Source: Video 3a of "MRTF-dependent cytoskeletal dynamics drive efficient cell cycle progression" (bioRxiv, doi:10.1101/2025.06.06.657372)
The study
The authors study the transcriptional cofactors MRTF-A and MRTF-B in SV40-immortalised mouse embryonic fibroblasts, and test what they do in cell shape, movement and proliferation. The cells (Mrtfa-/-; Mrtfb fl/fl, DoxMRTF-A; line 1F2 in the matching figure) lack MRTF-A. 4-hydroxytamoxifen (4OHT) deletes Mrtfb; doxycycline switches on HA-tagged MRTF-A together with GFP from the same transcript.

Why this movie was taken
It is the untreated condition (no 4OHT, no doxycycline), for comparison with cells given 4OHT alone or 4OHT then doxycycline. Single greyscale panel: the GFP channel, reporting expression of the inducible construct. The phase contrast is a separate movie (3b). Livecyte microscope, 10x objective, about 2 images/h. The printed clock runs from 000 to 4309 without a unit; the frame count suggests minutes (about 72 h). The legend says 40 h, a figure legend says three days. No scale bar is visible.

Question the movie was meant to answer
What GFP signal, if any, is present in untreated cells, and does it change during the recording?

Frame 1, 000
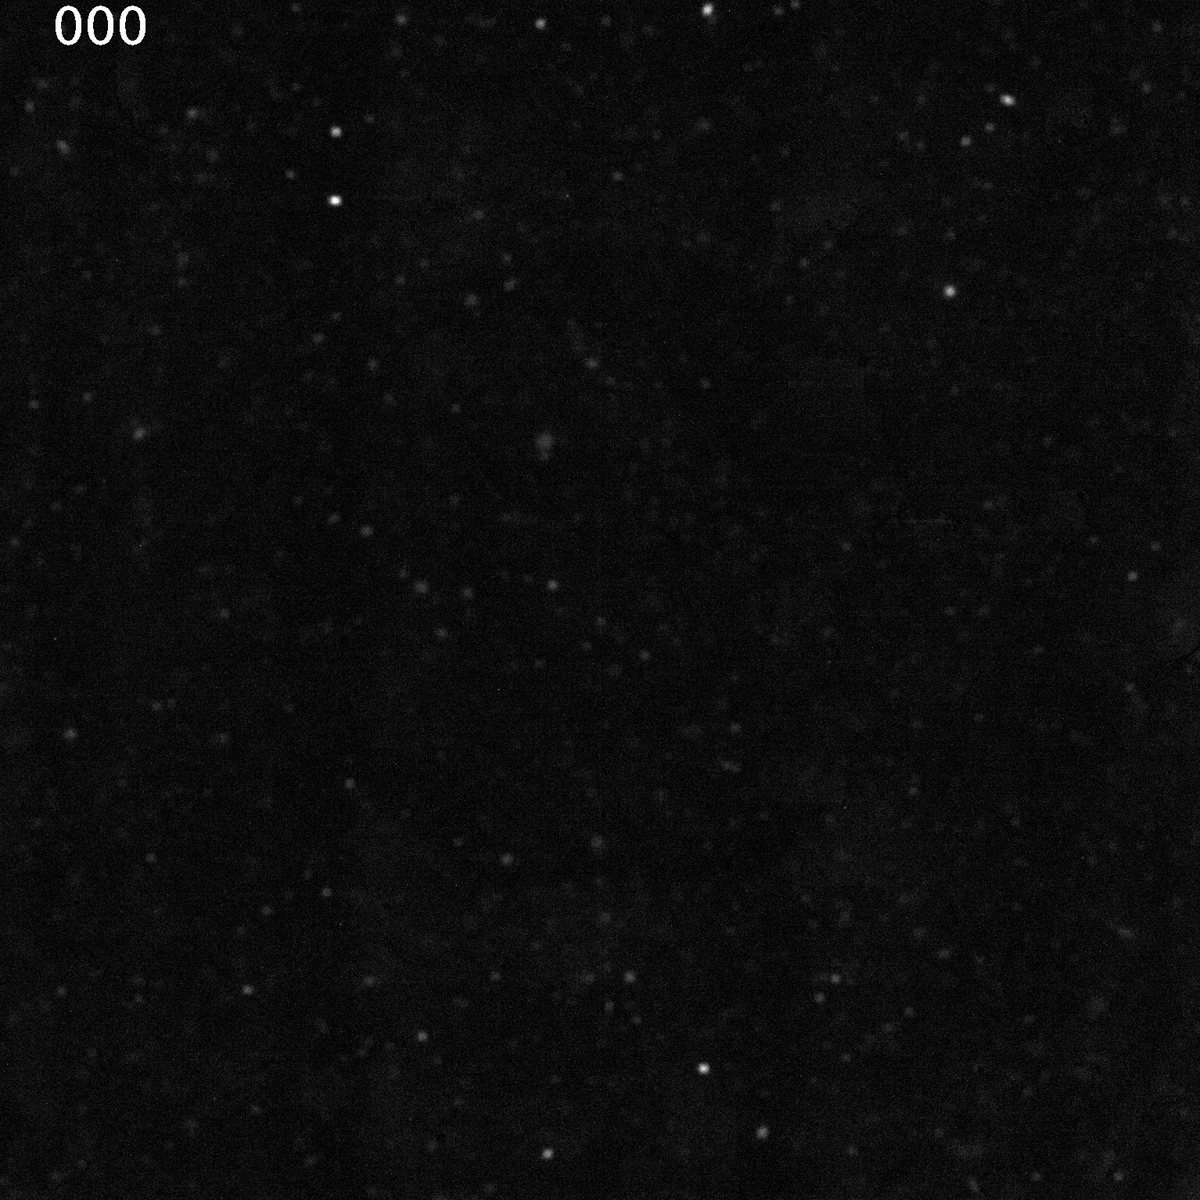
These mouse fibroblasts should be running their actin-linked gene programme on MRTF-B alone: MRTF-A is absent, and without 4OHT the floxed Mrtfb gene should remain intact. In other work, MRTFs bind monomeric actin through their RPEL motifs, and changes in the monomer pool control their nuclear accumulation (PMC4963197). When actin assembles into filaments, MRTFs gather in the nucleus and, with SRF, activate genes for actin, myosin regulators and adhesion proteins, coupling the state of the cytoskeleton to its own supply. The inducible construct would restore MRTF-A, but without doxycycline its promoter should be almost silent. GFP comes from the same transcript, so it reports that the construct is on, not where MRTF-A is or how active it is. MRTF-B is invisible here.

At the start the construct looks off: no spread fibroblast is filled with GFP, although the matching phase-contrast movie shows about forty cells scattered over this field. The many faint spots and roughly ten brighter compact ones are not cells: the same pattern, spot for spot, appears in the GFP movies of the other two cultures, so it probably comes from the imaging system. Non-expressing cells barely show in this channel, so darkness says nothing about their number or health.

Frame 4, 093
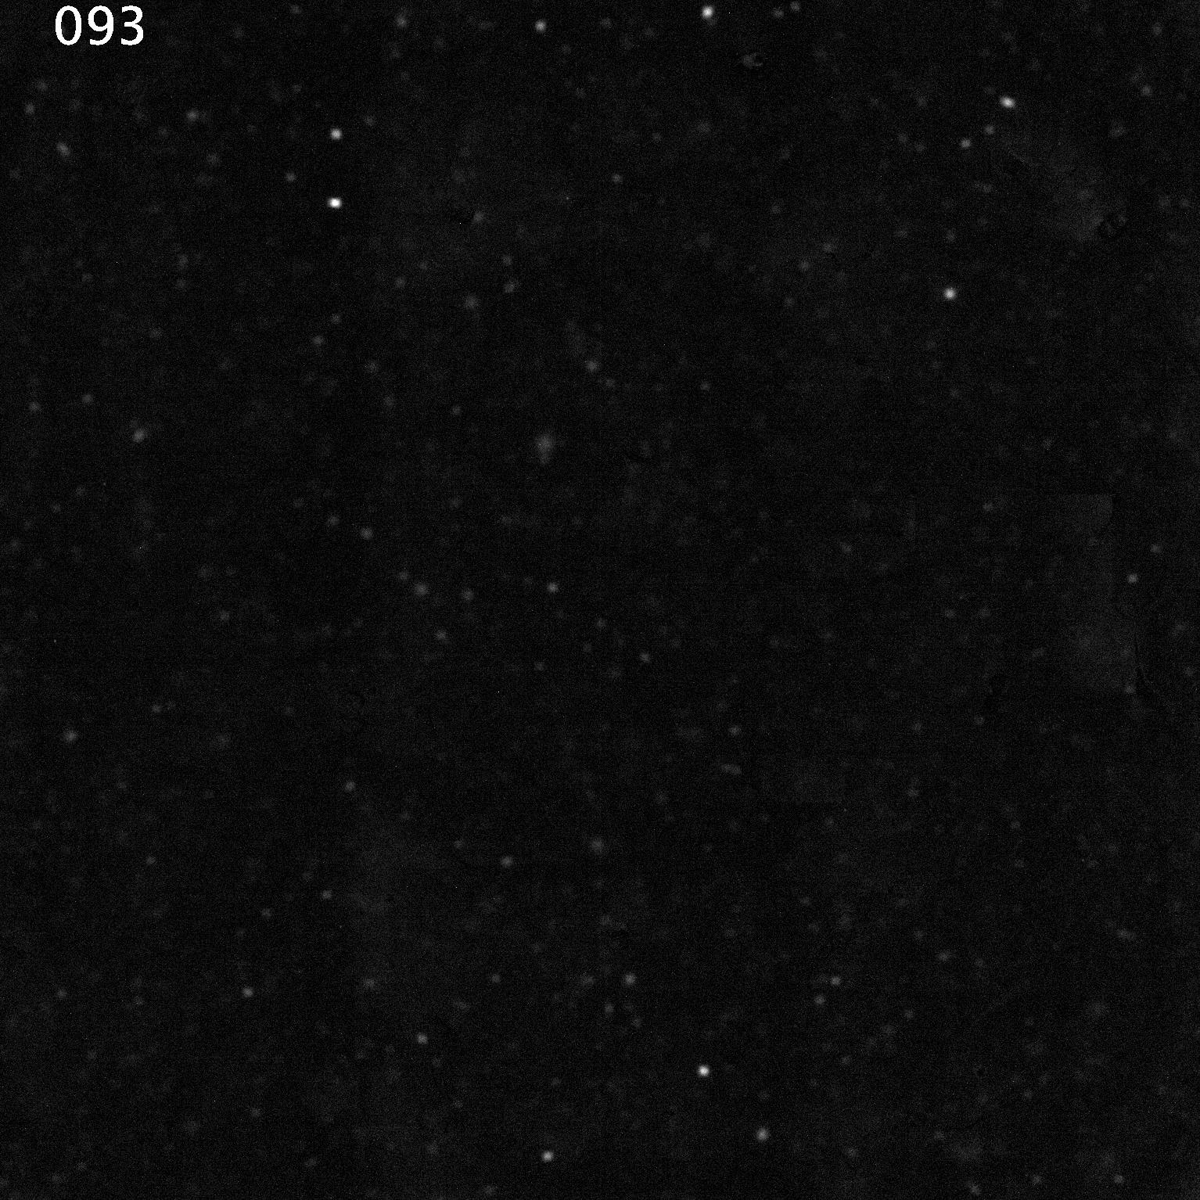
The inducible construct stays off over this first hour and a half. No fibroblast fills with GFP, as expected if the promoter is not engaged without doxycycline. The faint broad patches near the field edge have straight borders, which cells do not, so they are probably processing effects rather than early GFP.

The spots keep their arrangement and brightness, moving only by a tiny shared shift, as a pattern belonging to the imaging system should. Fibroblasts and lysosomes inside them would each move in their own direction. The living cells show themselves differently: phase contrast places a rounded, refractile cell exactly where a small dark ring appears near the edge, and spread cells lie elsewhere with no matching GFP. A rounded cell bends light strongly, which probably makes it visible here without any label; whether this one is entering mitosis or poorly attached is not clear. The living cells, with their MRTF-B activity, remain essentially unseen in this channel.

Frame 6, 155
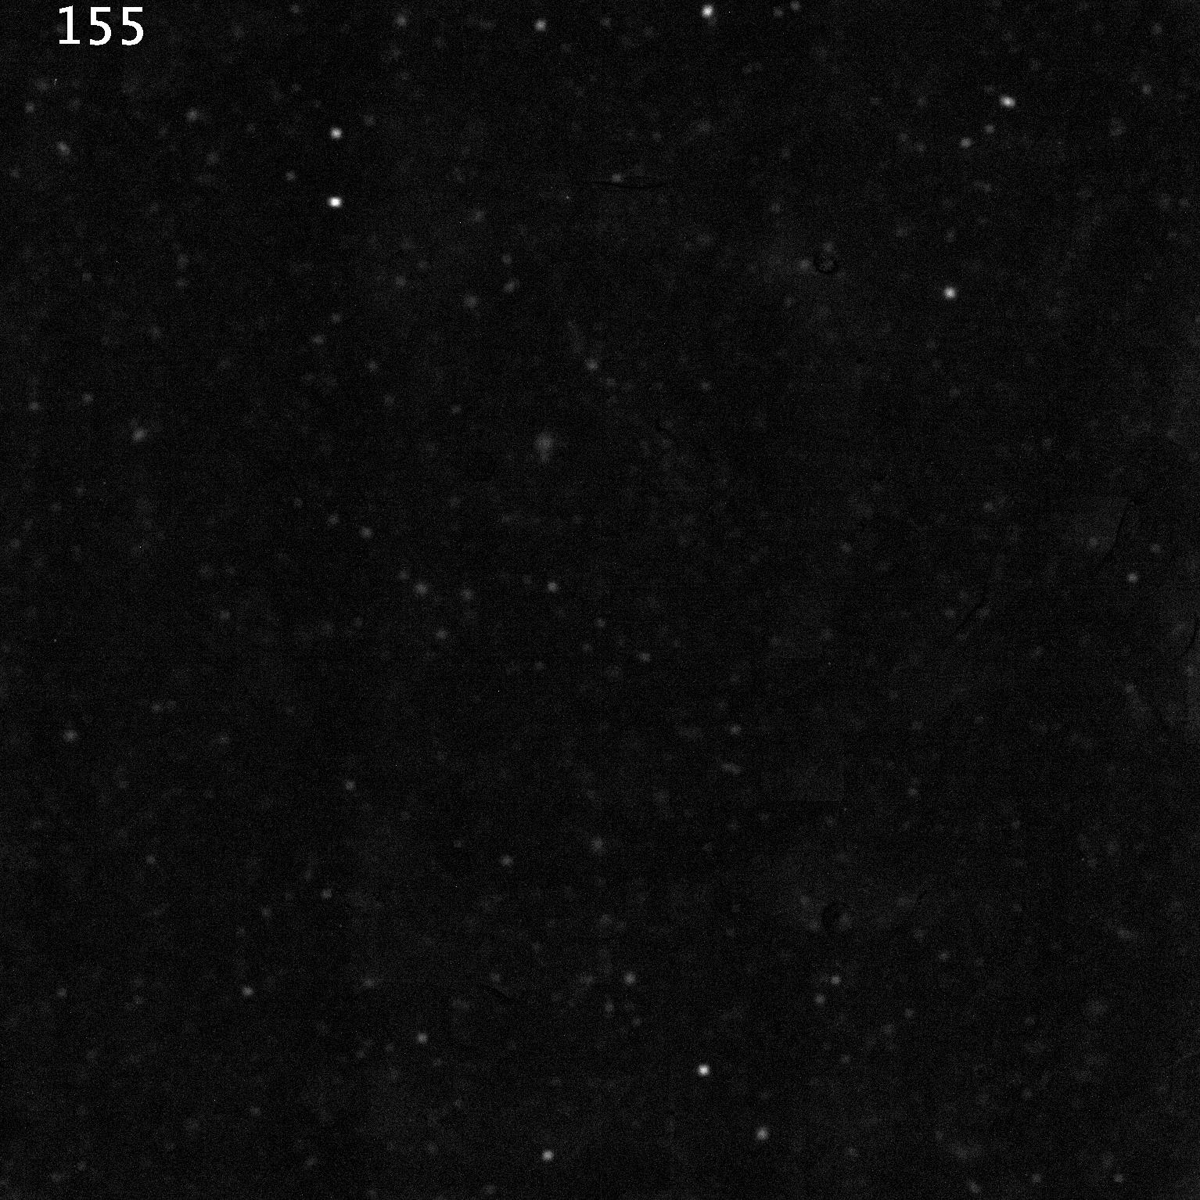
The fibroblasts still show no sign of expressing the inducible construct about two and a half hours in, if the clock is in minutes. No cell body fills with GFP, and the fixed spots keep their places and brightness. The test is still short: in the doxycycline-treated culture of the same study, GFP is hardly visible at this age either, so a rare cell that had just switched on by chance could be missed.

The living cells are not wholly invisible. Thin dark curves and small dark rings change place from frame to frame among spots that stay put. Phase contrast shows what they are: the curves follow the concave margins of spread cells, and the ring farther into the field is a single rounded cell, probably entering mitosis. Refraction at steep cell edges would explain such outlines. None carries GFP, and they say nothing about MRTF-B activity.

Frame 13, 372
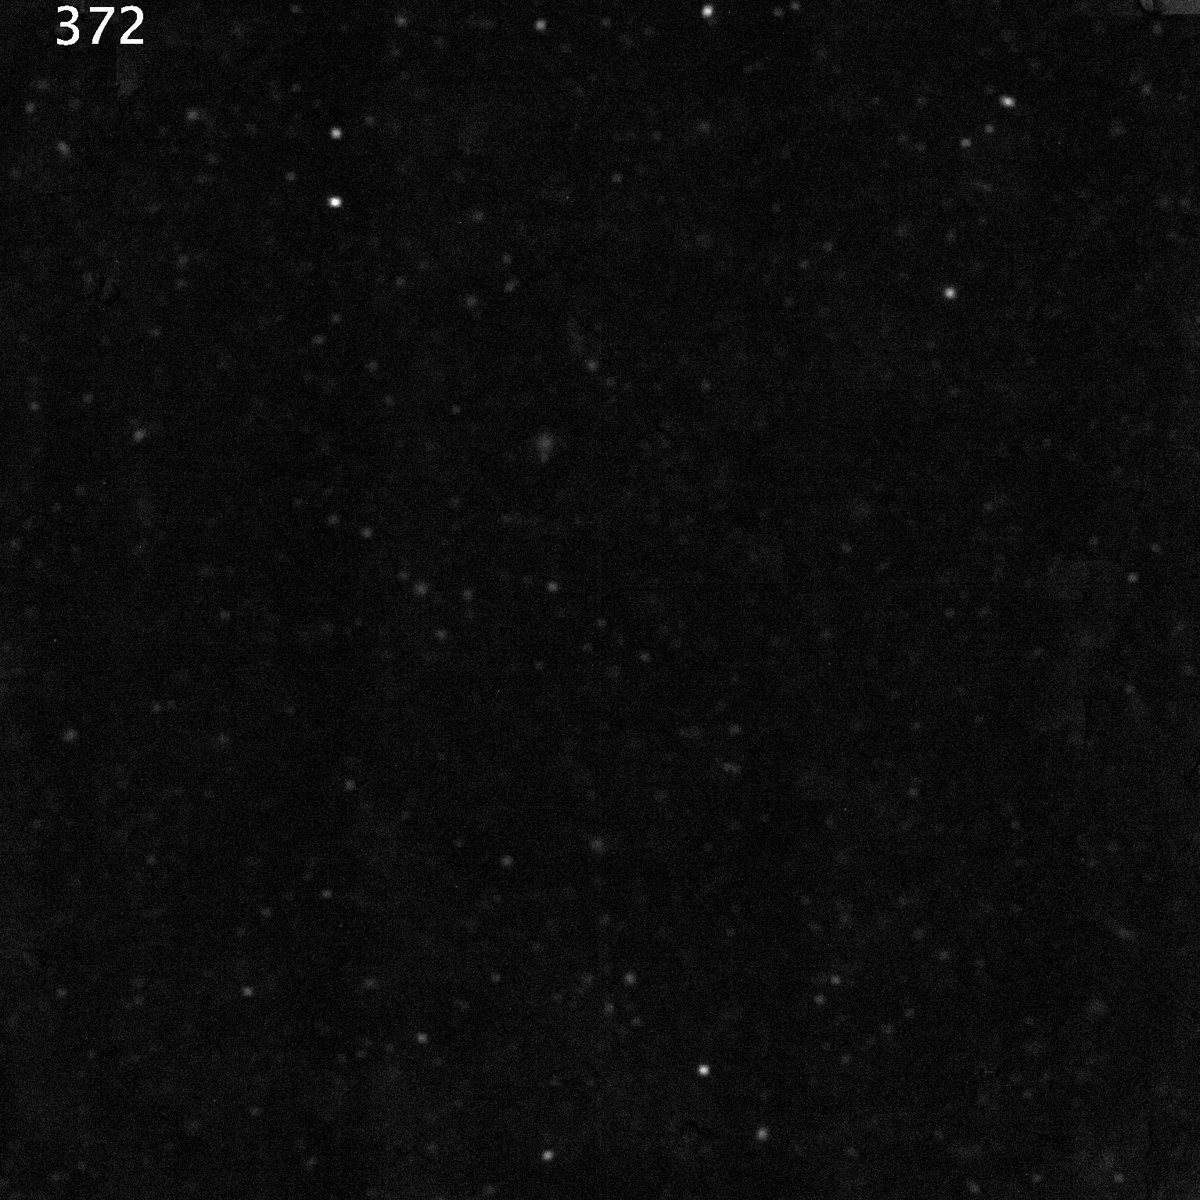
The fibroblasts keep the inducible construct silent through about six hours, and they divide while doing so. The small dark ring at 155 splits into a touching pair half an hour later, turns irregular and then disappears as the daughters flatten; phase contrast shows the same single round cell becoming two refractile daughters. At least three other cells in the field do likewise. Retracting, rounding, splitting and respreading within about an hour is the course of normal mitosis in adherent cells, so lack of MRTF-A does not stop these fibroblasts from dividing, with MRTF-B presumably sufficient.

No mother or daughter fills with GFP, and the fixed spots neither brighten nor move on their own. Nothing was added to switch the promoter on, so steady leak should already be at its plateau; only rare cells switching on by chance would appear later. The thin curved edge that stays near one place for several hours follows the concave margin of a long spread cell, which moves slowly and keeps its shape.

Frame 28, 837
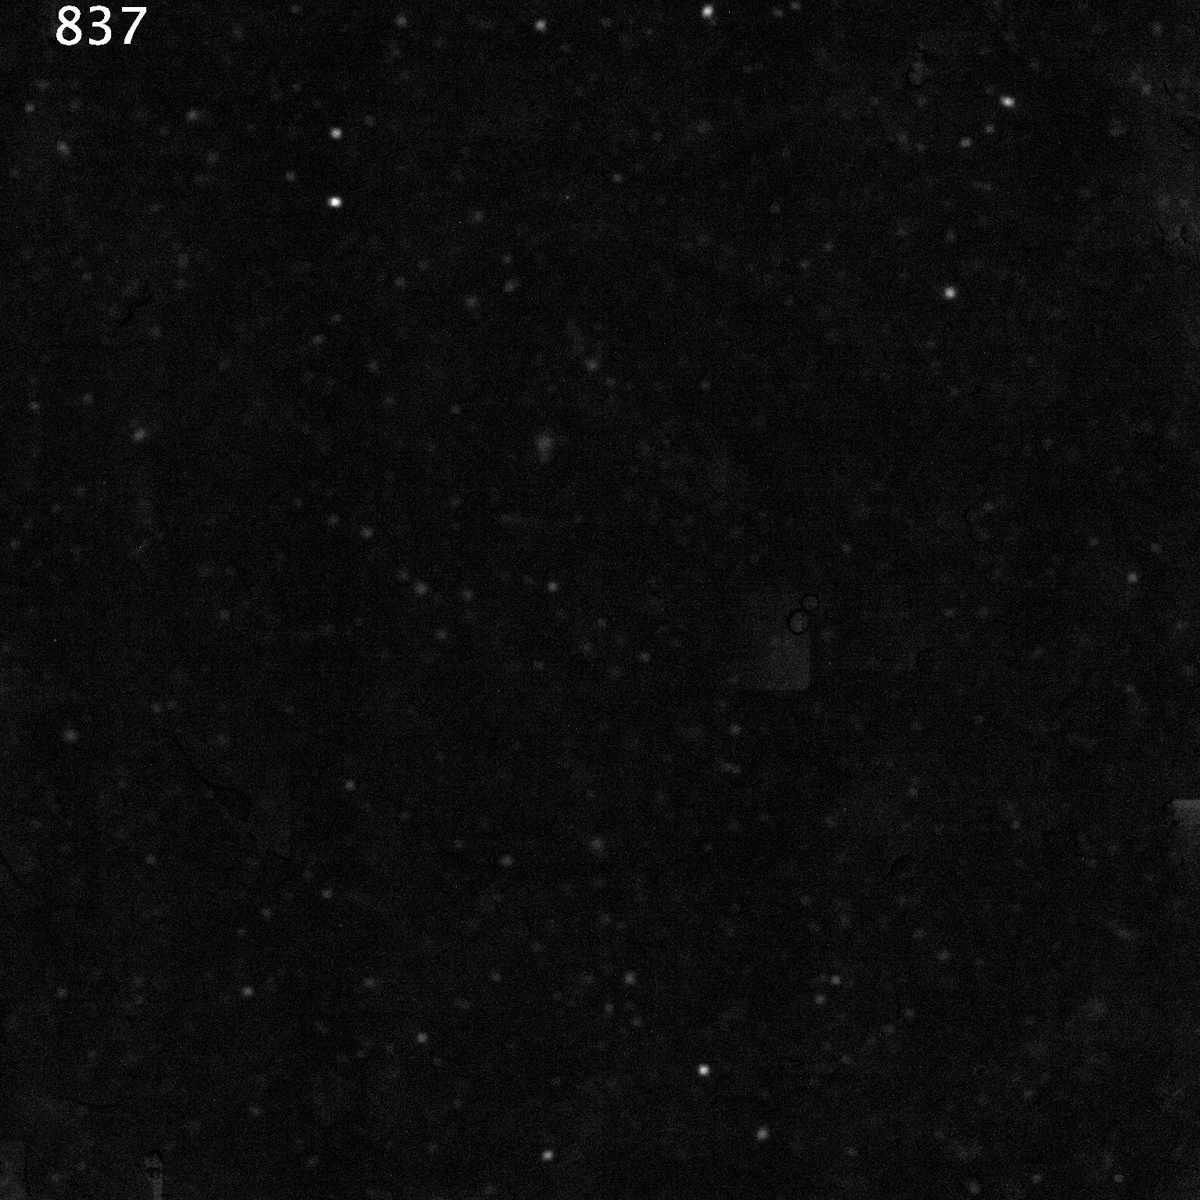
The fibroblasts keep the inducible construct silent to about 14 hours while their number grows: phase contrast shows roughly 55 cells at about five hours and over 80 now. No cell body fills with GFP, although cells given doxycycline in the matching culture are clearly GFP-filled by this age. The fixed spots hold their places and have dimmed by only about 6%. The pale patch beside the new rings has straight edges, so it is probably a processing effect, not GFP.

The dark outlines now include two kinds of rounded cell. In several places a smooth single body becomes an equal pair within half an hour, which is mitosis. The small cluster that stays near one place for about two hours is different: in phase contrast it is granular, changes arrangement and sheds small fragments, so it is probably blebbing or dying cells. The unequal touching pair a short distance away also has fragments beside it and fits the same reading better than daughters; I cannot tell whether it is the same cells. Long, thin outlines elsewhere are edges of spread cells.

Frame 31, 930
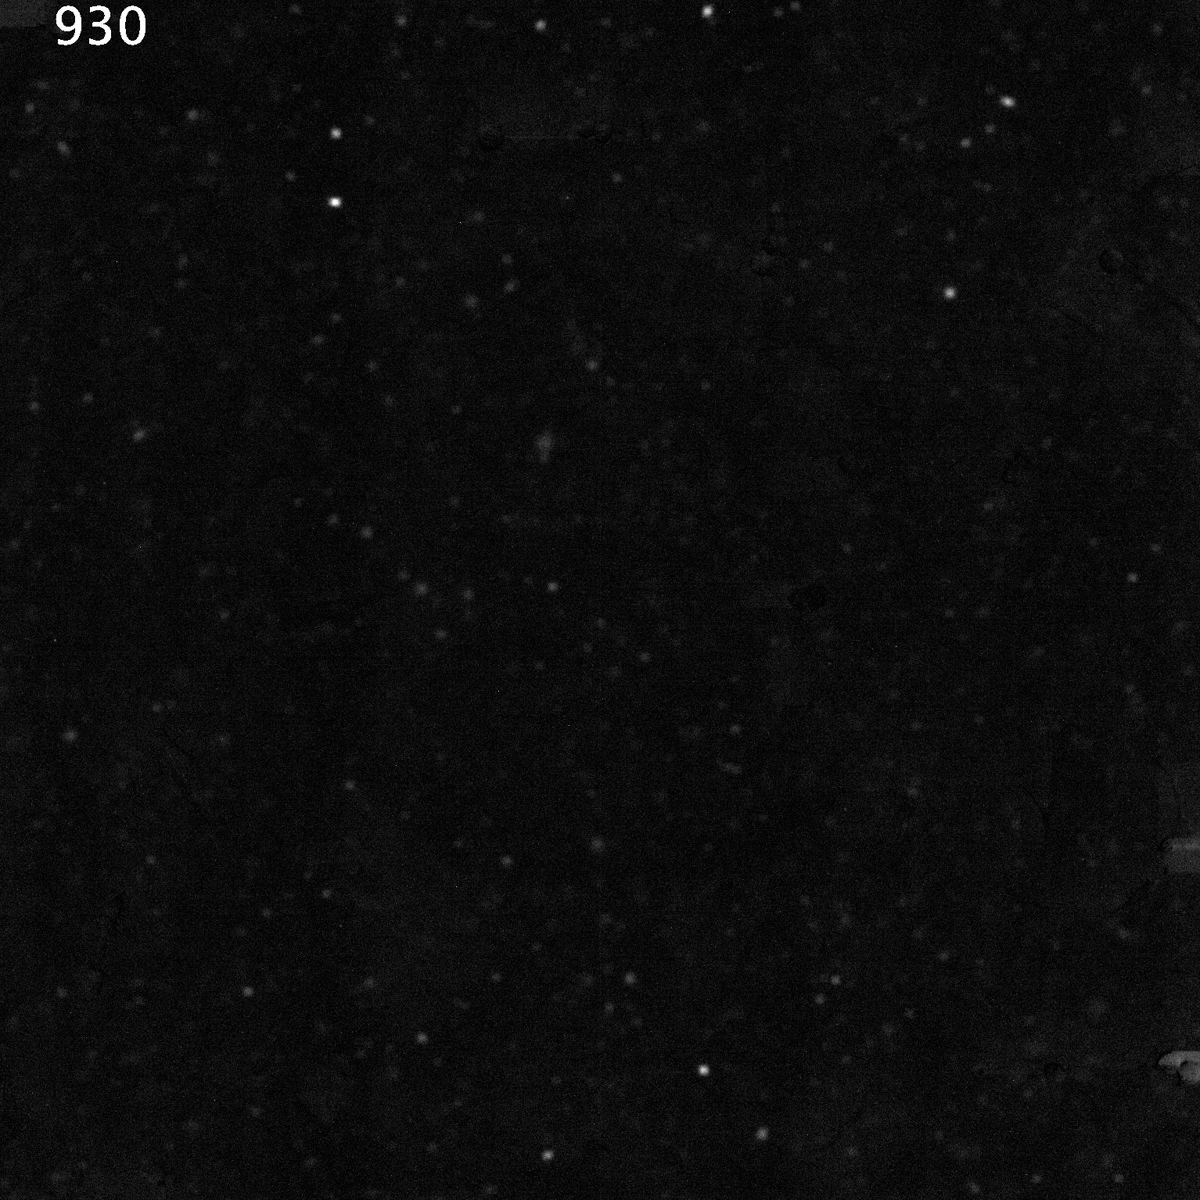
The fibroblasts still keep the inducible construct silent at about 15.5 hours, and dividing cells explain its strongest false signal. Two rounded cells appear near the field edge half an hour earlier; in phase contrast they are smooth and single, and the one at the border has now split into a touching pair. The bright streaks run straight and level outside these cells, so they are probably a processing effect set off by strongly refracting mitotic cells, not promoter activity. The level line that joined the two rounded cells ran between separate cells and is not a bridge between daughters. No spread cell fills with GFP, and the fixed spots stay put.

The unequal touching pair keeps its round outlines for about half an hour, then becomes an irregular dark clump near the same place. Phase contrast shows small refractile lumps that do not flatten, unlike the dividing cells nearby, so blebbing or dying cells are the likelier reading. Other rounded bodies that come and go in this hour and a half include several that become pairs. None contains detectable GFP.

